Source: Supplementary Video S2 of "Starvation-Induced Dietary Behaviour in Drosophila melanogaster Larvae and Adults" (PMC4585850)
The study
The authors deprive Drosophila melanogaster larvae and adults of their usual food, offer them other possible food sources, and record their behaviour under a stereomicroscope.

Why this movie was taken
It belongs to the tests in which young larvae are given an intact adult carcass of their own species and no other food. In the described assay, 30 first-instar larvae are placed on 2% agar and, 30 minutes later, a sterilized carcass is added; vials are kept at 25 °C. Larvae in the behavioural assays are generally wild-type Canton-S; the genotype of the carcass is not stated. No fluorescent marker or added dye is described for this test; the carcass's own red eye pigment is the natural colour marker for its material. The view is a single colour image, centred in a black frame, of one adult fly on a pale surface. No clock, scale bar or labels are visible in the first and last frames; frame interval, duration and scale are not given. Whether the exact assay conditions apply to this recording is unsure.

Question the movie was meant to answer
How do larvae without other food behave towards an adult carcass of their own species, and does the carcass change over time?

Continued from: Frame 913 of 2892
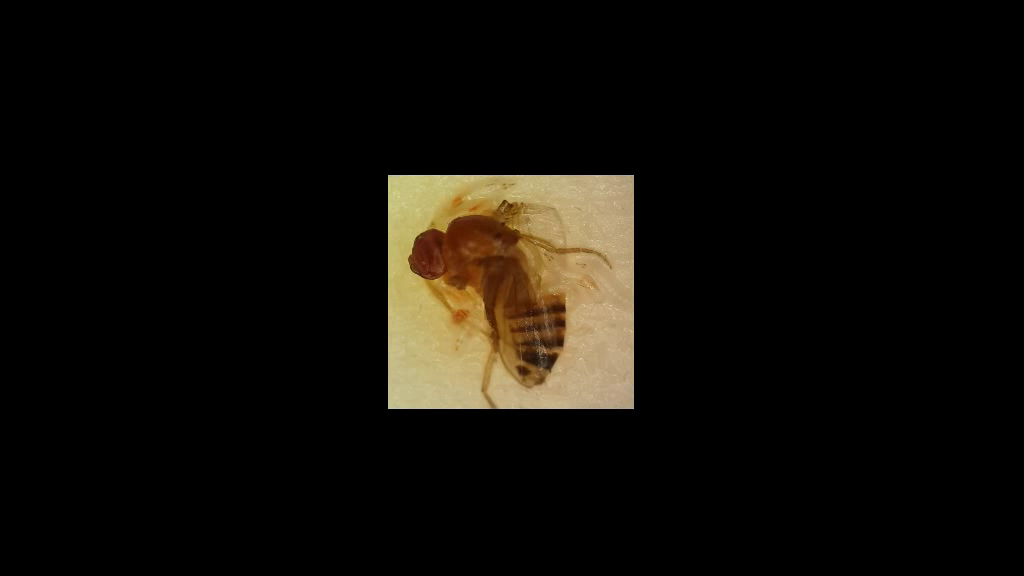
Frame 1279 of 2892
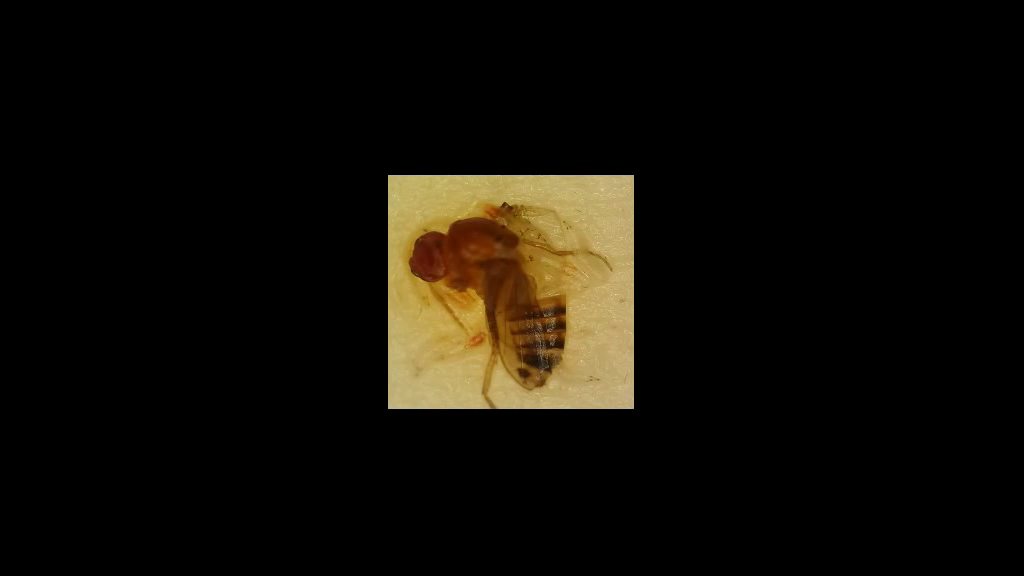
A larva crosses the whole dorsal abdomen while others return to the carcass and gather at its joints. The translucent animal on the tergites stretches to the last band, pushes its mouthparts over the edge near the abdomen's tip onto the agar, then draws its body after them and sweeps outward. The bands it has left are in their old order, and the pale, uneven edge that remains is probably its rear overlying the last tergite, not a bite. The abdomen wall thus served as a path.

The two fed animals above the thorax complete their pass. One red gut travels past the neck and round the front of the head before it disappears there, while mouthparts come out below the head near the front leg; the other gut reaches the wing base. The animal now going round the head is the one that came back from beyond the wing, so different larvae use the head margin in turn.

Beside the thorax-abdomen junction, several mouthpart-like marks are clustered by the end, so more than one larva is probably probing there; swallowing is not visible. The red-loop larva reaches the hind leg at the wing edge, then turns, its loop swinging round as its pale front extends onto the agar. Near the outstretched foot, the turned larva reaches across the leg toward the wing. The visible eye and cuticle remain unbreached.

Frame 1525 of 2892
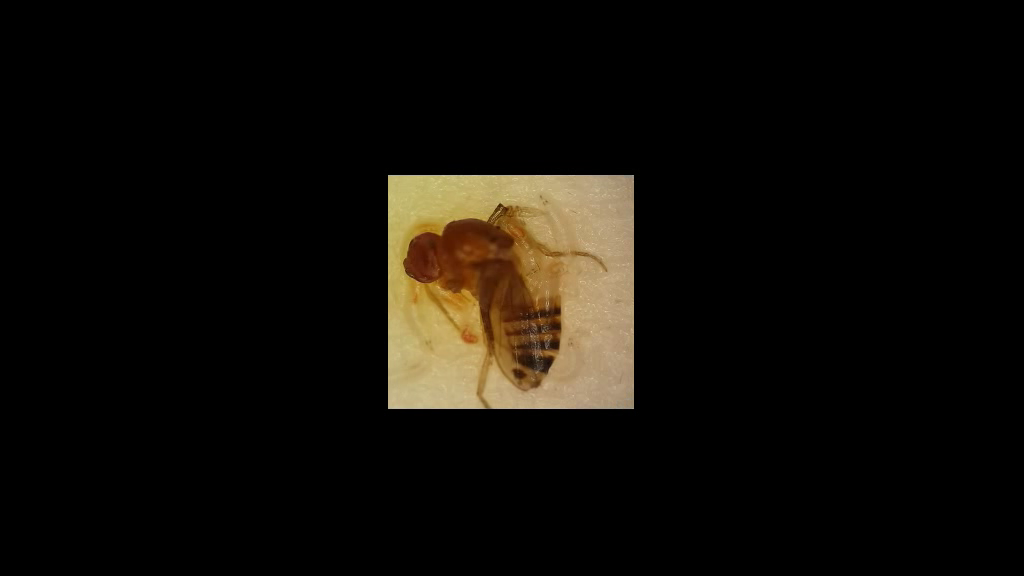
Larvae are crowding the carcass's joints while others search and turn back. The fed animal at the wing base moves along the thorax edge until its red gut lies near the hind-leg base, uncovering the dark wing hinge. At the thorax-abdomen junction, a larva leads with its mouthparts from the waist onto the front tergites, where they are seen against the first dark band; its glistening body follows late on, and nearby orange streaks draw closer and compact. It starts the same route as the earlier crosser, and swallowing is not visible.

Another fed larva crawls out below the head, its mouthparts far ahead of an orange streak that stays near the head. It is probably the one whose gut vanished round the front of the head, or a neighbour sharing the site. The abdomen-tip larva pulls its tail off the last tergite and makes a U-turn back to the flank, leaving a clean tergite edge, which supports overlap rather than a bite. A third reaches out past the wing. Beside the front leg, the red loop turns in place.

The exposed eye and cuticle still show no breach; the paler agar is a lighting change.

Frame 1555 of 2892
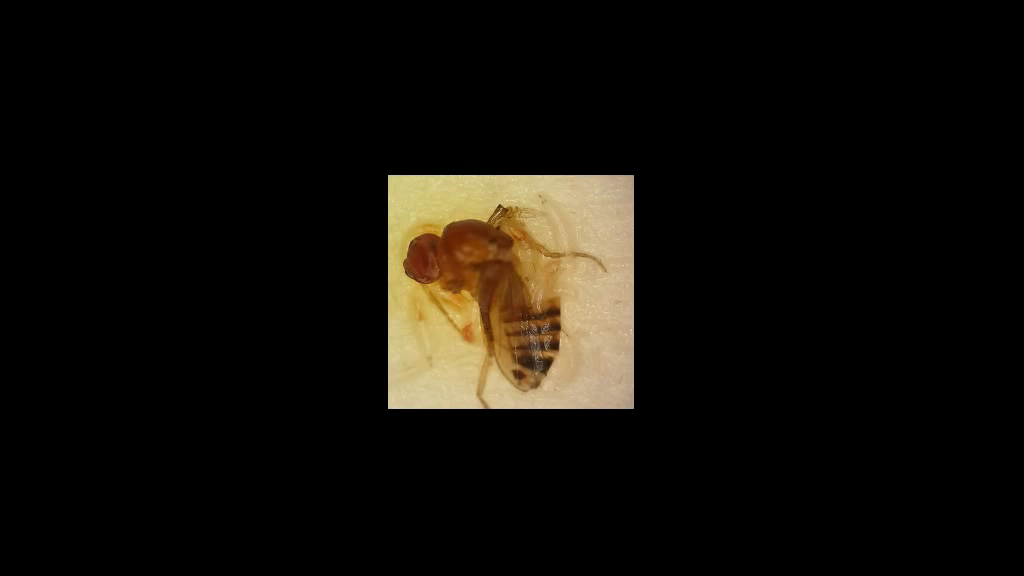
The abdomen-tip larva completes its turn back and re-engages the carcass. Its dark mouthparts swing in from the agar, reach the tergite edge early, then stay there while its pale body remains curved behind. Holding the hooks against one spot fits probing or scraping where tergites meet or near the soft side membrane, although rest is possible and neither swallowing nor a tear is visible.

Other larvae keep searching. The animal that emerged from beneath the head crawls farther onto the agar, and its orange streak now advances about as far as its mouthparts. Its rear is therefore being drawn along instead of staying anchored, further supporting gut contents. Near the waist, mouthpart-like marks shift toward the wing edge and the orange patch moves slightly closer, consistent with continued probing there. The red loop beside the front leg compacts in place, and the larva reaching past the wing nearly holds still.

The visible cuticle and eye remain unbreached.

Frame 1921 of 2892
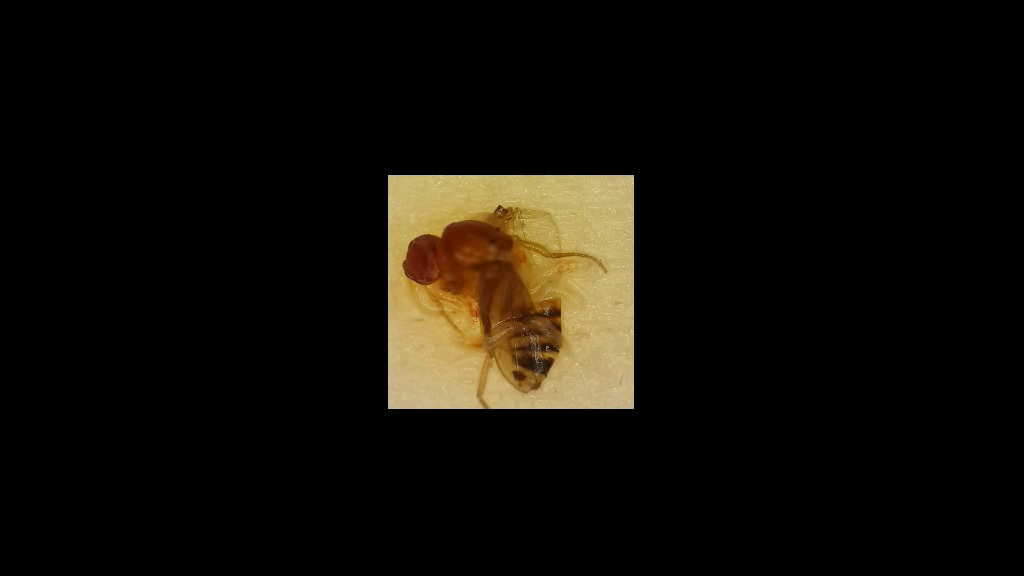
Two more larvae climb onto the carcass, this time from opposite sides, bringing their mouth hooks against the wing and dorsal abdomen. The animal that crawled out from under the head bends back toward the abdomen: its mouthparts reach the wing edge first and pause, then cross the membrane, and its orange streak follows to the hind leg. This head-first, gut-later order again fits ingested material being carried.

The flank larva mounts from the opposite side, its mouthparts and then its pale body spreading across the middle tergites. By the end, translucent bodies overlap there, probably these two. Moist surfaces may help them cling, and odour or taste may draw them back, but like the earlier crosser they may only be passing over.

The red-loop larva shifts up toward the thorax, its gut elongating. Mouthparts near the waist probe outward, then disappear, while shiny bodies remain there. The animal beyond the wing reaches farther, then leaves the view.

The tergite bands show through the larvae without a visible tear, and the eye remains whole; swallowing is not visible.

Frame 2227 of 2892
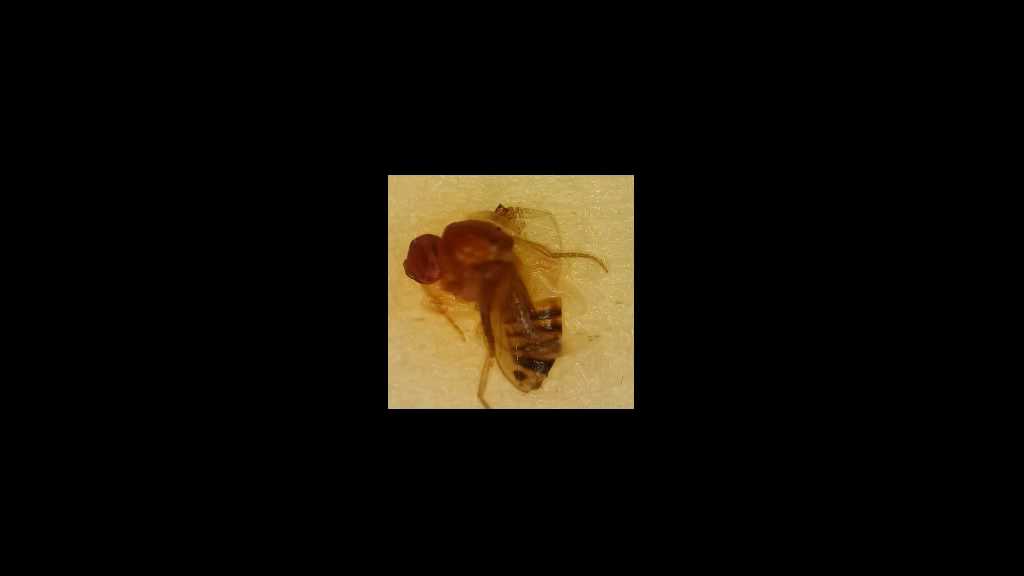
The two larvae on the abdomen treat it largely as a crossing and a place to turn, which supports the earlier suspicion that mounting need not mean feeding there. The orange gut streak at the hind leg is drawn onto the wing early; the bodies bunch over the middle tergites, then separate. One stretches toward the wing base. The other, probably the fed crosser, reaches the far flank, and its mouthparts extend well onto the agar by the end, with its pale front following and its rear still overlying the tergites. The clear wing and bands left behind show no scrape or tear.

The red loop beside the thorax lengthens, then vanishes, probably under the wing or thorax. A reddish, translucent bulge later covers the lower thorax and wing base, perhaps that larva climbing there. Mouthparts briefly appear behind the thorax and withdraw, another short search. Orange material spreads along the front leg, possibly another gut.

The eye remains whole, and swallowing is still unseen.

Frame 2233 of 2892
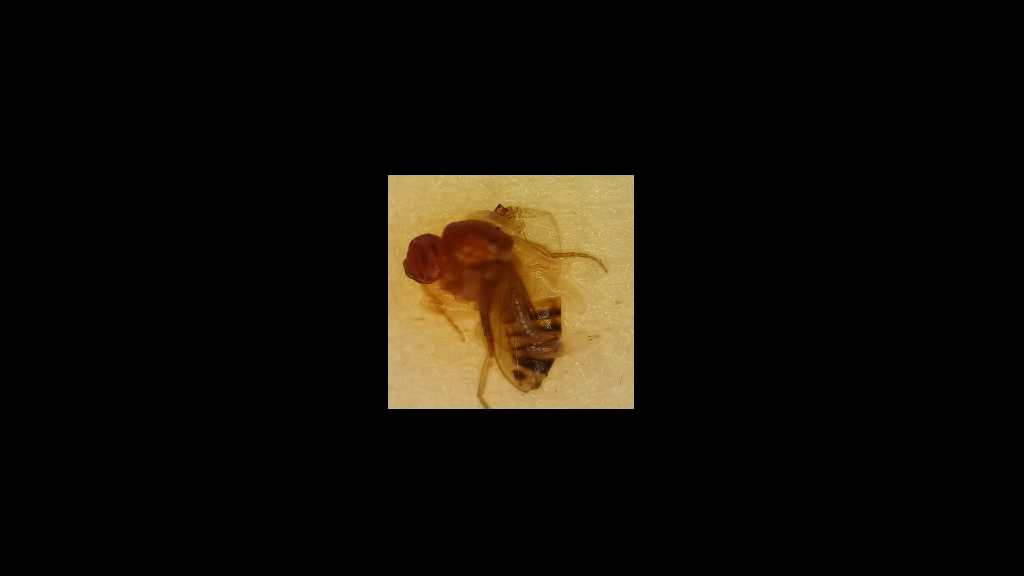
The larvae hold their positions over this very short interval, so the carcass is serving as a resting or anchoring surface as much as a route. The animal stretched off the far flank keeps its rear over the tergites and its mouthparts out on the agar. The paired dark marks there sit slightly closer together, which could be a small flexing or rolling of the head skeleton, while the body gains almost no distance. The reddish patch inside its rear, near the flank edge, also stays put, as gut contents would if no crawling wave had passed through. The wet glints along its back strengthen a little, perhaps from a slight change in body-wall curvature, though a lighting change would do the same.

The larva stretched toward the wing base likewise keeps its outline. This probably is a pause at the end of a reach, before the flank animal either pulls its rear off or withdraws. The visible tergites, wing and eye show no new damage.

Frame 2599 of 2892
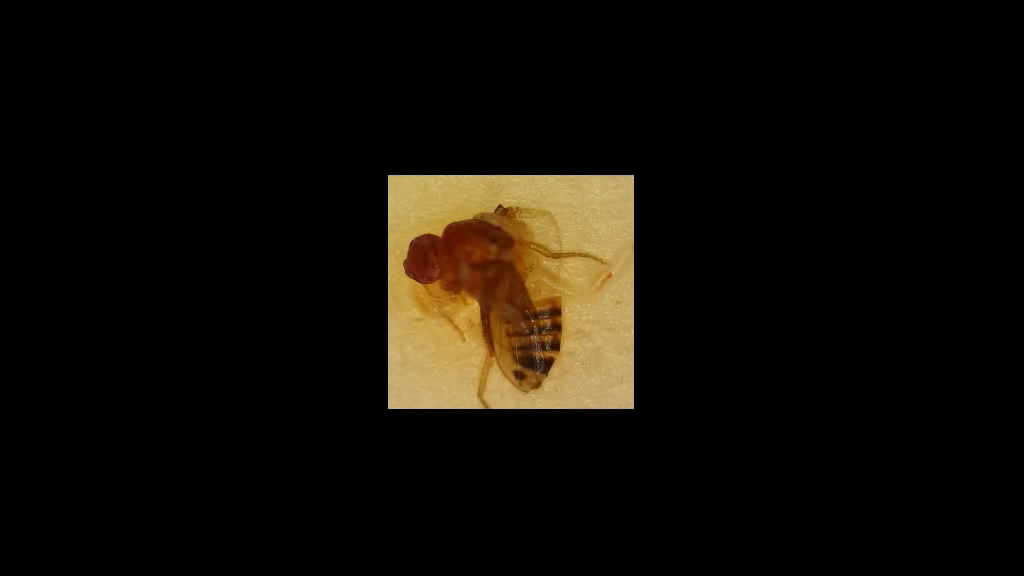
The flank larva ends its pause by pulling off the abdomen. Its red gut streak first slides from over the tergites onto the agar while the tail stays anchored; its mouthparts sweep toward the abdomen's tip, then back round toward the hind foot, before the rear releases and follows. A larva typically sweeps its head from side to side before choosing a new direction (PMC3156121). It crawls past the foot, the streak trailing until it lies beside the foot and the front is out of sight. This strongly supports gut contents as the source of the reddish patch in its rear. The foot, which had drooped toward the abdomen, is straightened outward as the mouthparts cross it and stays so, probably pushed by the larva, since the carcass has no movement of its own.

The second larva on the wing gradually draws its rear off the middle tergites and shortens toward the hind-leg base. Both leave clean, ordered bands, so crossing the dorsal abdomen did no visible damage.

Larvae still work at the joints: mouthparts reach out behind the thorax and withdraw, leaving a pale bulge there, and mouthpart-like marks cluster near the waist late, beside an orange patch. Hidden feeding there is plausible, but swallowing is not visible, and the eye remains whole.

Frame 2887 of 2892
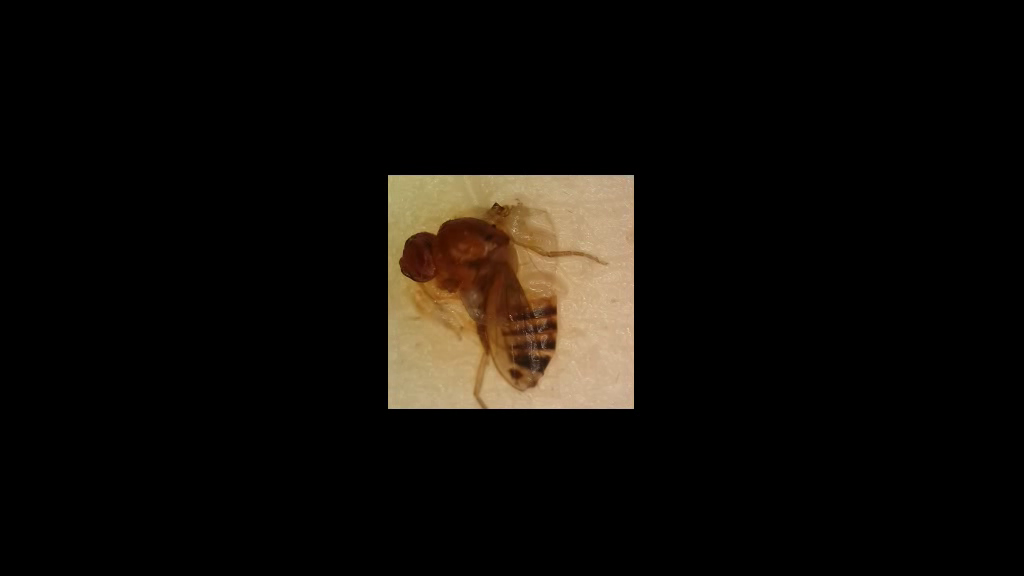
Larvae are still trading places at the carcass: one fed animal leaves while another arrives. The red gut beside the hind foot slides out of view by about the middle of the interval, while the foot keeps the straightened pose it took when that larva crossed it. Behind the thorax, mouthparts approach across the agar to the thorax margin and slip out of sight there, with a faint pale body trailing. That is directed approach, probably guided by odour or taste, though a chance return is possible. Another translucent larva lies over the dorsal edge of the thorax, its dark mouthparts clear against the pale body, then draws them back; late on, other mouthparts come out past the wing hinge.

Other larvae settle at the joints. A glistening body wraps around the hind-leg base and ends as a smooth bulge, while another curls at the waist. Mouthparts below the neck repeatedly shift near the front leg.

The carcass itself does not move: its late shift is shared by marks in the agar, so the view moved. Its eye and tergites remain externally whole: red guts point to earlier ingestion, but the feeding site stays hidden.

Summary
The system links hungry young larvae to a dead adult whose cuticle still encloses its tissue. Larvae sample the carcass and agar with mouth hooks on sweeping heads, and body-wall contractions then draw up the rear. Through their clear body walls, red material serves as a tracer of ingestion.

A red spot beside the abdomen at frame 1 became, by frames 121-205, a streak moving with a larva. By frame 577, red streaks had followed mouthparts out from under the thorax at the neck and across the leg, and a red loop had come out below the head, making gut contents the best reading. Larvae left, turned and came back (frames 577-1279) and gathered at the waist, leg bases and head margin (1279-1555). One crossed the dorsal abdomen from waist to tip (about 691-1340), and two more climbed over it later (about 1751-2480), all leaving its bands ordered. At frame 2887, bodies still lay at the waist and leg bases, while the visible eye and tergites remained whole. No frame shows swallowing, so feeding probably happened earlier or on a hidden side.

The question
The movie answers partly. Larvae stay with the carcass: they probe its margins (frames 103-211), come back after excursions (889-1279), crowd its joints (1279-1555) and cross its surface (from about 691 on). Red guts (clearest at 577-913 and 1555) strongly suggest they had eaten its pigment, although no bite or swallow is seen and another source is not excluded. In other work, starved larvae readily eat dead adults (PMC6257210). In this paper's companion movie, a larva keeps its mouth hooks working at one end of a red-coloured egg, which loses its smooth outline; no exposed part of this carcass is worked open like that.

The carcass hardly changes on its exposed side: frames 1 and 2887 show the same joined body, banded abdomen and red eye. The one lasting change is a foot straightened outward as a larva crosses it (about 2521), which is displacement; the small late shift of the body is shared by the agar. Tissue loss underneath is untested, and without a control object or time scale, attraction and feeding rate cannot be judged.

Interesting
First, larvae carry red guts although the visible eye stays intact (frames 577-1555). They may reach pigment through the far eye or the neck. I am fairly confident about the gut contents, but unsure of the entry route. Filming from below, dissecting the carcass and using white-eyed carcasses would test both.

Second, larvae make excursions and come back, often after head sweeps onto bare agar (frames 205, 889, 1555). Larvae pause and sweep their heads before taking a new direction (PMC3156121), so this could be local search around known food, guided by odour or taste. The returns are clear but the cue is not. Tracking wild-type, smell-deficient and taste-deficient larvae around a carcass or an inert dummy would separate guidance from chance.

Third, larvae cluster at the waist and leg bases (frames 1279-1555, 2887), while those crossing the dorsal abdomen leave no visible damage. Thin membranes may offer access, or crevices may offer moisture and shelter; I hold this moderately. Sealing joints, puncturing tergites and comparing larval occupancy and dyed-tissue uptake would test it.

